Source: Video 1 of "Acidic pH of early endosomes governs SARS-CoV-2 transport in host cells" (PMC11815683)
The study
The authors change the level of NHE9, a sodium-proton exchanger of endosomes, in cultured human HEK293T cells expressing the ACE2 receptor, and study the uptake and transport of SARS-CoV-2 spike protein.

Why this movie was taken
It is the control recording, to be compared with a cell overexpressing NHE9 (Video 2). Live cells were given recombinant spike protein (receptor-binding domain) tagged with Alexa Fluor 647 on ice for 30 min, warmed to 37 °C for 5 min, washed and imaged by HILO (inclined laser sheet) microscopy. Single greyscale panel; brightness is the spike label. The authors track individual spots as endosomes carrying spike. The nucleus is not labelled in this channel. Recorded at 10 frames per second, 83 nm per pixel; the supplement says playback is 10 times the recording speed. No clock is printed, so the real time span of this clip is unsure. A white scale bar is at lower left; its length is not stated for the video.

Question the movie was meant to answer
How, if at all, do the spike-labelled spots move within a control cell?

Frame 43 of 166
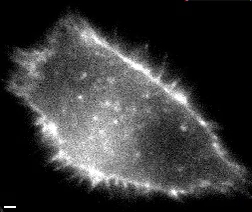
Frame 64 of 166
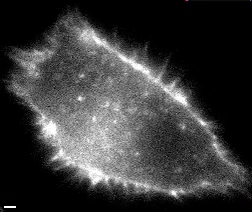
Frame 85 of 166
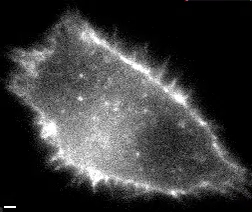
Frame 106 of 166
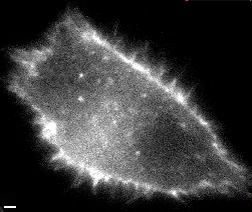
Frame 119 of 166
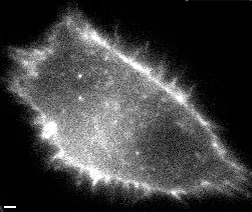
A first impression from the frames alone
Surface spike condenses into one dense, persistent marginal patch. Frames: this site begins as separate streaks, rounds into a compact mass between about frames 43 and 52, and stays the most saturated site on the edge to the end while many interior spots fade. The upper margin shows no matching gain. Knowledge: ligand bound to a receptor can gather through clustering, local membrane folding or macropinocytic ruffling. Inference: the cell may be collecting ACE2-spike into a cap or building a ruffle there, so surface ligand would be redistributed faster and farther than any tracked carrier moves. If it is an uptake site, tracking spots only would miss a main route. A display stretch to offset bleaching could exaggerate the brightening, but would not by itself turn streaks into a rounded mass at one site.

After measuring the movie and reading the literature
Cell-edge spike patch spreads, perhaps folded membrane
In one cell, one bright spot on the edge slowly spreads and fades less than the rest of the cell, but it does not condense, and folded membrane would explain it at least as well as gathering of the viral protein.

The test that would decide this question cannot be run here. The movie has one label, spike RBD bound to ACE2, and no membrane dye or depth. So extra spike and extra membrane look the same, and the first reader's interpretation, ligand gathering at one site, can be neither supported nor excluded. All of it rests on one patch in one cell.

What is seen is a bright site on the left-lower edge where two short streaks merge into a filled patch. Relative to the rest of the cell it gains 37-44%, against 7-8% for the upper margin and 11-14% for the lower. It ranks first of all margin windows, although other margin sites gain too. Drift and repeated frames do not explain this.

Much speaks against the claim as written. Once the roughly 1.5-fold rise in display gain is divided out, the true signal in the core probably falls, to about 0.76-0.85 of its start; the upper margin falls to about 0.7 and the interior to 0.63. The estimate is rough. The patch therefore fades less than the rest, and the apparent brightening is largely display. It spreads instead of condensing, nearly doubling in area at its own half-maximum. Change is gradual, with no event at frames 43-52. Roundness is transient, and the surroundings do not empty.

A fold, ruffle or thickening edge is the simplest account, by inference. Topography alone is known to mimic receptor clusters (PMC11217499). Real ACE2 super-clusters form at contacts with spike-expressing cells and are blocked by RBD fragments (PMC10507024), though RBD on a bilayer does cluster with ACE2 (PMC12563039). No uptake cup is visible, and a spot detector that works elsewhere finds no spots leaving inward from about frame 65 on.

The one other movie, one cell, shows margin thickening but no compact mass: 0 of 1. Treatment effects are untestable.

One practical point: Fig 3B shows what looks, by eye, like this same cell labelled NHE9+, and mmc2.mp4, listed as Video 1, is a different cell. This clip is probably Video 2, not the control. 

The paper tracks interior spots and does not mention the patch. What remains new is one example of a familiar ambiguity, so I score it low.

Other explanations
1) True ACE2-spike enrichment (cap or cluster), about 20%. For: largest relative gain on the margin. Against: spreading, no measured depletion around it; RBD is normally monovalent (established knowledge); RBD-containing fragments block the ACE2 super-clusters made by spike-expressing cells (PMC10507024). Not excluded, because RBD on a bilayer does cluster with ACE2 (PMC12563039). Untested: needs a membrane reference.
2) Macropinocytic or other bulk uptake site, about 5%. For: a broad mass at an active edge. Against: no cup or ring seen; the inner border is static; spots in the flank just inside the patch number 0-2 per window and 0 from about frame 65 on, while the same detector keeps finding 2-3 and 3-6 in areas with visible spots. Untested: no fluid-phase marker, and a large dim vesicle would be missed.
3) Purely display gain, unequal bleaching or clipping, about 10%. For: the gain rises about 1.5-fold, the patch is clipped, and absolute core signal probably falls. Slower bleaching or better replenishment at the edge could give part of the relative gain. Against: it outgrows every other margin window and its outline changes.
4) Axial focus drift alone, about 5%. For: edges gain against the centre over the whole cell. Against: the patch's growth is local and continuous. Untested: no z-stack.

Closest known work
Nearest: PMC11217499 (opened): membrane folds give false receptor clusters; a membrane marker resolves it. Same: more membrane mistaken for enrichment. Differs: single-molecule localisation of TfR and CD59. Left as new: only one time-lapse example with RBD on one cell edge. 
PMC11507850 (opened): review of ruffles at cell edges, macropinocytosis and receptor internalisation; no spike in the passages read. 
PMC10507024 (opened): ACE2 super-clusters at contacts with spike-expressing cells, actin-rich, blocked by RBD fragments; differs in needing a partner cell. 
PMC12563039 (opened): S1-RBD on a bilayer clusters with ACE2 under A549 cells; differs in basal contact. 
PMC10696029 (opened): RBD at the periphery with ACE2 and live uptake into Rab5 endosomes in cardiomyocytes; no growing patch in the passages read. 
PMC10885885 (not opened, abstract only): spike subunits and macropinocytosis in macrophages.

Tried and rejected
Step change at frames 43-52 (rejected). Duplicate frames and lateral drift (rejected). Dependence of the relative gain on noise setting or fitting range (robust, 37-44%). Display gain as the sole cause (unlikely, a check, but it does make a probably falling signal look like a rising one). Local emptying (not found). Inward-leaving spots (not found; detector works on visible spots). The first affine fit crashed and was redone. Not possible here: membrane dye, actin, z-stack, raw counts, true clip duration, more cells. Search for live nanoparticle-spike redistribution gave nothing relevant.

